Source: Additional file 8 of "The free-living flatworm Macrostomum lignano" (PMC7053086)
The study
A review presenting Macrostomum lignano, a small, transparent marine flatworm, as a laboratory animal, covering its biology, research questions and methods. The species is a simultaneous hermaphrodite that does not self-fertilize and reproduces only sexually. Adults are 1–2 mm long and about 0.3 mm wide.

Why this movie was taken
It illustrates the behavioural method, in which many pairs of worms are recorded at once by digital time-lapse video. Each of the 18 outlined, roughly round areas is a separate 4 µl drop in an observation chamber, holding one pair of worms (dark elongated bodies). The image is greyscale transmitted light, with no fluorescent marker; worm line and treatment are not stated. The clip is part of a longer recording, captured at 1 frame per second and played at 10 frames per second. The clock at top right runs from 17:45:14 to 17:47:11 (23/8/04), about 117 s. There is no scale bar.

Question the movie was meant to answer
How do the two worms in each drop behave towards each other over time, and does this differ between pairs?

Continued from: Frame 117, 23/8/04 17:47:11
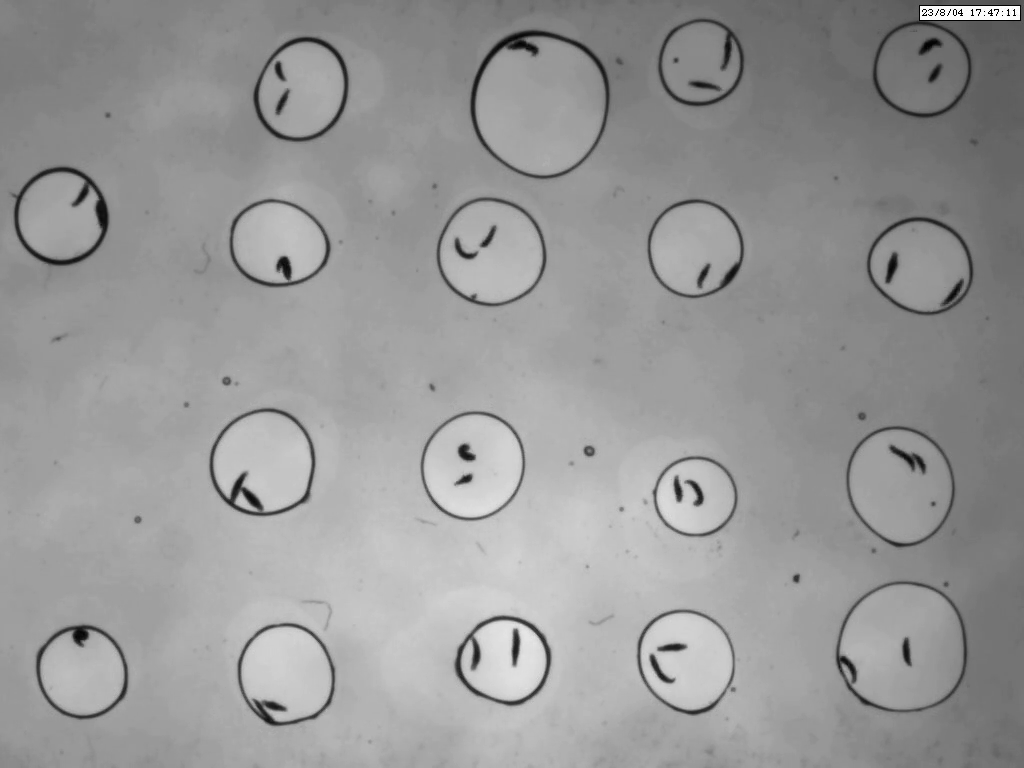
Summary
Each drop lets two simultaneous hermaphrodites find each other, engage and part. The worms move by travel, probably ciliary gliding (one circled the lower-left drop at up to about a body length per second), and by muscular shortening, stretching and bending, which changed some bodies within one second (17:45:14–17:45:17). Early on, most partners lay apart or loosely in contact. By 17:45:38 at least three pairs had wound into tight mutual coils, and at 17:45:56 all four third-row pairs were entwined, together with the lower-left and central second-row pairs. Two kinds of coil followed one another: a shifting one, as in reeling, and a nearly motionless disc, as expected for interlocked tails, though stylets are not resolved. Still discs lasted 7–20 s: lower-left (17:45:51–17:46:03, about 17:46:18–17:46:27, and 17:46:58 to the end), left third-row (17:46:00–17:46:11), second third-row (17:46:26–17:46:32) and left second-row (17:46:28–17:46:47); the third third-row pair was nearly still from 17:46:12 to about 17:46:17 and compact until 17:46:27. In the left second-row and the second and third third-row drops, both partners then lay individually folded side by side for about 6 s, the best suck candidates here. Other worms folded long after contact or without any, so folding alone is not diagnostic.

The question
Partly answered. Partners approach, touch, coil, loosen and sometimes re-engage, and pairs clearly differ. Roughly ten of the 18 pairs coiled closely at some point. At least five (four with clear still discs, plus the third third-row pair) held a compact, nearly still posture for the 5 s used elsewhere to score copulation [PMC7393371], and the lower-left pair did so three times; the central second-row pair stayed knotted but kept turning. The middle bottom-row and lower-right pairs stayed apart. Comparing 17:45:56, 17:46:11, 17:46:35 and 17:46:52 shows this best. The movie does not resolve tail contact, confirm sucking or reveal sperm transfer. This species copulates about six times an hour [PMC7393371], so a pair that did nothing in two minutes need not be a poor mater, and without worm line or treatment the differences cannot be explained.

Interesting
1. Stillness after engagement. In the left third-row drop, both worms lie in contact without moving from about 17:46:46 to the end, some half a minute after their still disc broke up. They may rest, perhaps held by adhesive glands. Confidence in the stillness is high, in a link to mating low, because other pairs were equally still with no coil beforehand. Tracking whole bodies after many bouts would test it.

2. Folding without a partner. The lower-right margin worm lies motionless until about 17:46:24, then folds and reopens repeatedly with its partner far away. Since *M. lignano* usually sucks almost immediately after copulation [PMC7393371], more than a minute of prior stillness favours routine flexing over a suck from a mating before the clip. Confidence in the folding is high, in its function low. Virgin isolated worms, filmed at higher magnification, would provide the control.

3. Uneven engagement across drops. All four third-row pairs were entwined by 17:45:56. In the two widest drops, the top-row pair first touched at about 17:46:26 and then lay overlapped at the margin without a clear coil, and the lower-right pair never met. Loading time, treatment or encounter rate could contribute. Confidence is low with so few drops. Randomising positions and varying drop width at fixed volume would separate these.

